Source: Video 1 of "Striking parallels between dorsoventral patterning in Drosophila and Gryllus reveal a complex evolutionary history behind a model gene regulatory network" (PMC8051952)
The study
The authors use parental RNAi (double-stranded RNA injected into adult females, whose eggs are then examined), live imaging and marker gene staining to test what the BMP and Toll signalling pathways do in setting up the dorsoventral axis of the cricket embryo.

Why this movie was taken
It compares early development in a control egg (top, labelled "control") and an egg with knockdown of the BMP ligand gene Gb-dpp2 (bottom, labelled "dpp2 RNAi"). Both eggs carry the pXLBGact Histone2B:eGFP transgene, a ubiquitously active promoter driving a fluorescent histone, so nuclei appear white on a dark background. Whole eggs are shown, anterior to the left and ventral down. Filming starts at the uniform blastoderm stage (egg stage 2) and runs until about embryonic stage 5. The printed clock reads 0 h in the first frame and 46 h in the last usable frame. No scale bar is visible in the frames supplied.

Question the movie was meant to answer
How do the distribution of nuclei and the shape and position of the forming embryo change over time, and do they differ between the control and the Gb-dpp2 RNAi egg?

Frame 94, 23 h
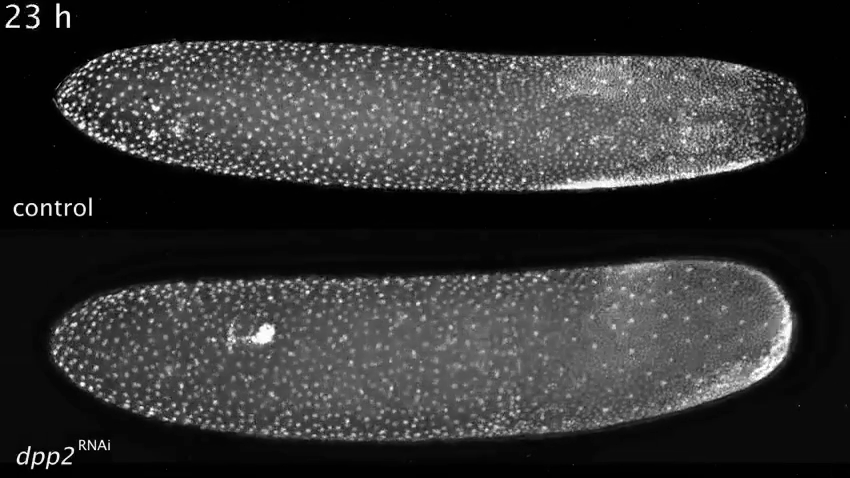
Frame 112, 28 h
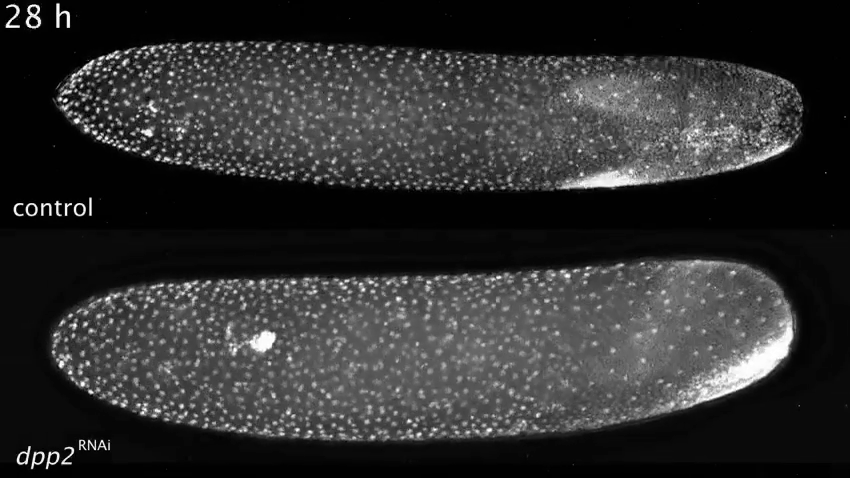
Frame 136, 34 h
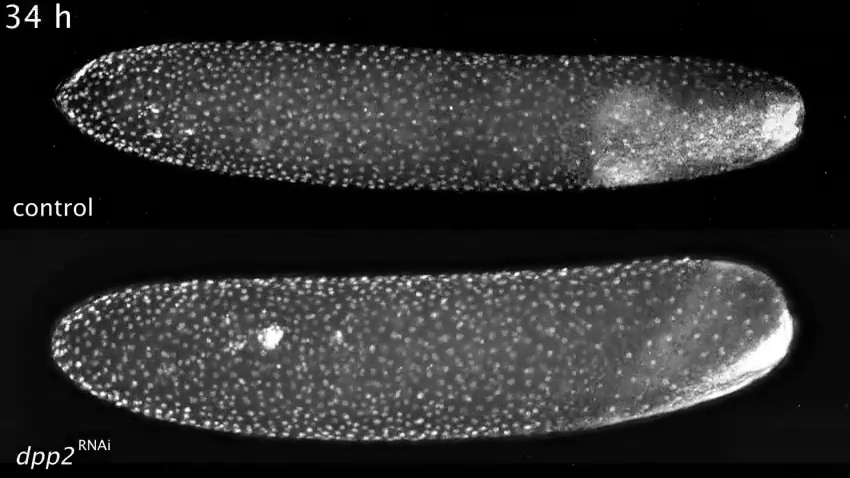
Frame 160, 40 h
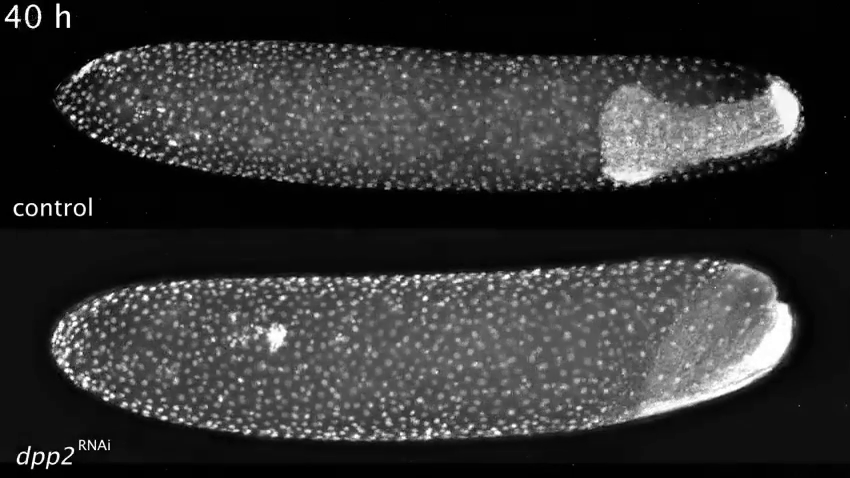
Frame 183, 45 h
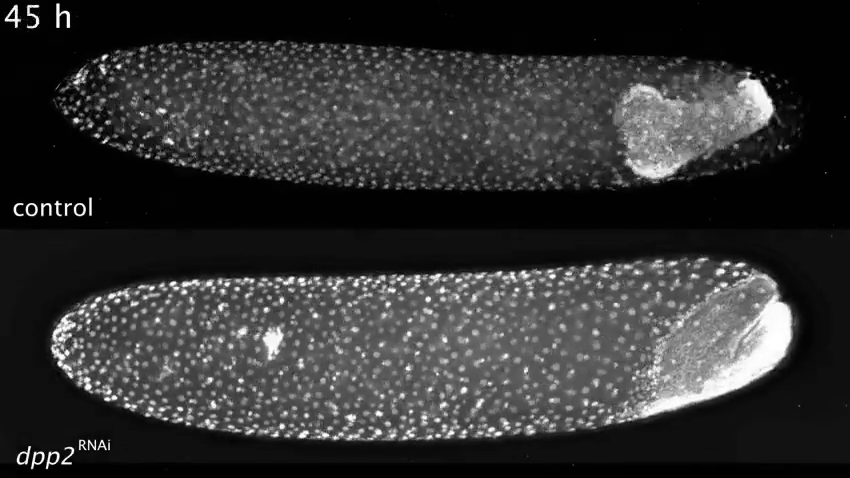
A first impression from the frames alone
Lowered Gb-dpp2 separates lengthwise condensation from lateral narrowing. Seen: both embryonic sheets shorten toward the pole. Only the control's two fields approach each other across the flank, join by about 34 h and become a lobed band with a slender trunk. The knockdown sheet recedes lengthwise but still reaches close to the dorsal margin at 46 h. Established: in insects BMP generally promotes dorsal and extraembryonic fates. Inference: posterior contraction may be largely independent of BMP, while narrowing may need a dorsoventral difference in fate or cell behaviour. One egg per condition and a hidden far side limit this.

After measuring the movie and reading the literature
Lowering BMP weakens narrowing of cricket embryos
In three filmed cricket eggs with lowered BMP signalling, the early embryonic sheet still slid to the rear of the egg but narrowed towards the belly less than in two control eggs, as the authors already described in words.

The cricket embryo begins as a sheet over the rear of the egg. Normally two dense lateral plates meet at the ventral midline and form a narrow band with broad head lobes. The first reader proposed that lowering Gb-dpp2 separates two motions: lengthwise contraction persists, sideways narrowing is lost.

The tests against this come first. In the very egg it was drawn from, dorsal-flank tissue rotates 38 degrees towards ventral between 12 and 34 h, against 39 in the control, and kymographs show the same streaming. Its dorsal edge retreats over most of its length. The control flank does not shorten lengthwise while its plates join (1.01); its sheet shortens later, as its rear end leaves the pole. All-round imaging, staining and knockdown level of the filmed eggs cannot be obtained here, so cause remains untested.

What holds is weaker. Comparing eggs after equal rearward movement, 3 of 3 BMP-knockdown eggs (two dpp2, one tkv) keep more of their angular width, 0.76 to 0.95, than 2 of 2 controls, 0.44 and 0.61. Three of three Toll1 eggs also narrow little (0.92 to 0.95). Rearward movement occurs in all eight. The main dpp2 egg is the mildest; its ventral sweep is absent or much weaker in the other two BMP eggs. Mixed dpp2 phenotypes in the paper fit a partial effect. The tkv egg later rounds up rather than forming a band.

View angle adds to the visible contrast: both control eggs show the convergence line on the visible face, the main knockdown near its edge. It is not the whole story, because the paper's fixed ventral views show tkv embryos as wide, short caps beside narrow control bands.

The simplest reading, inferred, is that narrowing needs a difference between dorsal and ventral tissue, whereas sliding rearwards does not. Altered cell behaviour without a fate change is not excluded.

I had suspected that knockdowns redirect contraction into the long axis. The matched comparison does not support this early on for BMP: lengths are 1.03, 1.02 and 0.96 against 1.03 and 1.04. A late effect remains possible.

The paper already reports posterior-directed, nearly symmetric condensation without lateral plates, and possible loss of convergent extension. In Tribolium, loss of BMP-dependent shape changes likewise makes condensation more radial. Only the measurements are left as new. Verdict: observation partly confirmed, clean separation unsupported, core result already in the source.

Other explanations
1. View angle inflates the visible contrast (about 0.7 as a partial cause). In 2 of 2 controls the convergence line lies on the visible face (zero circumferential motion near +15 to +20 deg); in the main dpp2 egg it lies near +40 deg. The main control also looks less bent (2.3 vs 4.1% EL), as a rolled egg would; but the three Toll1 eggs have similar bend (1.9-2.6), so bend alone is weak evidence. Lateral fixed controls have the band at the ventral edge (Fig 7 C1). Against it as sole cause: fixed ventral views of tkv still differ from control, and curvature-corrected angular narrowing differs.
2. Partial knockdown or residual asymmetry in the main egg (about 0.6). For: phenotypes are mixed, about a tenth of 203 dpp2 eggs wild-type-like and the rest spread over several classes or dead (my reading of Fig 3 suppl 1D); ventral sweep differs between the 2 dpp2 eggs. Against: no lateral plates form. Not testable per egg.
3. Delay only (about 0.1). Against: narrowing is weaker at equal rearward movement; no lobed band at 46 h; fixed dpp2 embryos remain posteriorly condensed at ES 4-5. The tkv egg does become compact later, but as a rounded mass.
4. Failed convergent extension from disturbed segmentation or other cell behaviour, not fate (about 0.25). Irregular wg stripes in dpp2 and tkv fit this; not excluded.
5. Brightness or display artefact (under 0.05): contrast-normalised flow and kymographs agree.

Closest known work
PMC8051952 (source, opened): same eggs, same conclusion in words; no strain measurement found.
PMC6047830 (Tribolium, opened): nearest other paper. Without BMP-dependent, tissue-specific cell shape changes, condensation is "more radially symmetrical" and gives a tube-shaped germband; intercalation, dorsal thinning and gastrulation are treated as functionally independent. Same principle; differs in species, and there the tube still undergoes convergent extension.
PMC4423117 (Oncopeltus, opened): dpp, sog and Toll1 knockdowns give DV-symmetric patterns; dpp loss makes the whole germ band mesodermal; twi narrowing is put down to convergent extension in anatrepsis.
PMC10320337 (Rhodnius) and PMC9259616 (Gryllus nuclear movements): search abstracts only.
Left as new: only numbers, in 3 BMP-knockdown, 3 Toll1 and 2 control eggs.

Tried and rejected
Early redirection of contraction to the long axis in BMP eggs: not supported by the matched-progress test, although unmatched windows had suggested it. "Both sheets shorten" during joining: rejected for the control flank. Full loss of ventral movement: rejected for the main dpp2 egg. Egg bend as a test of roll: weak, since egg shape varies and Toll1 eggs overlap the control. Median kymographs failed for the knockdown (outline error) and were replaced. Segmentation failed for early knockdown frames, tkv, and the masks of dpp2 frame 160 and video 4 frame 80; these were not used. A combined flow run returned no output and was split.

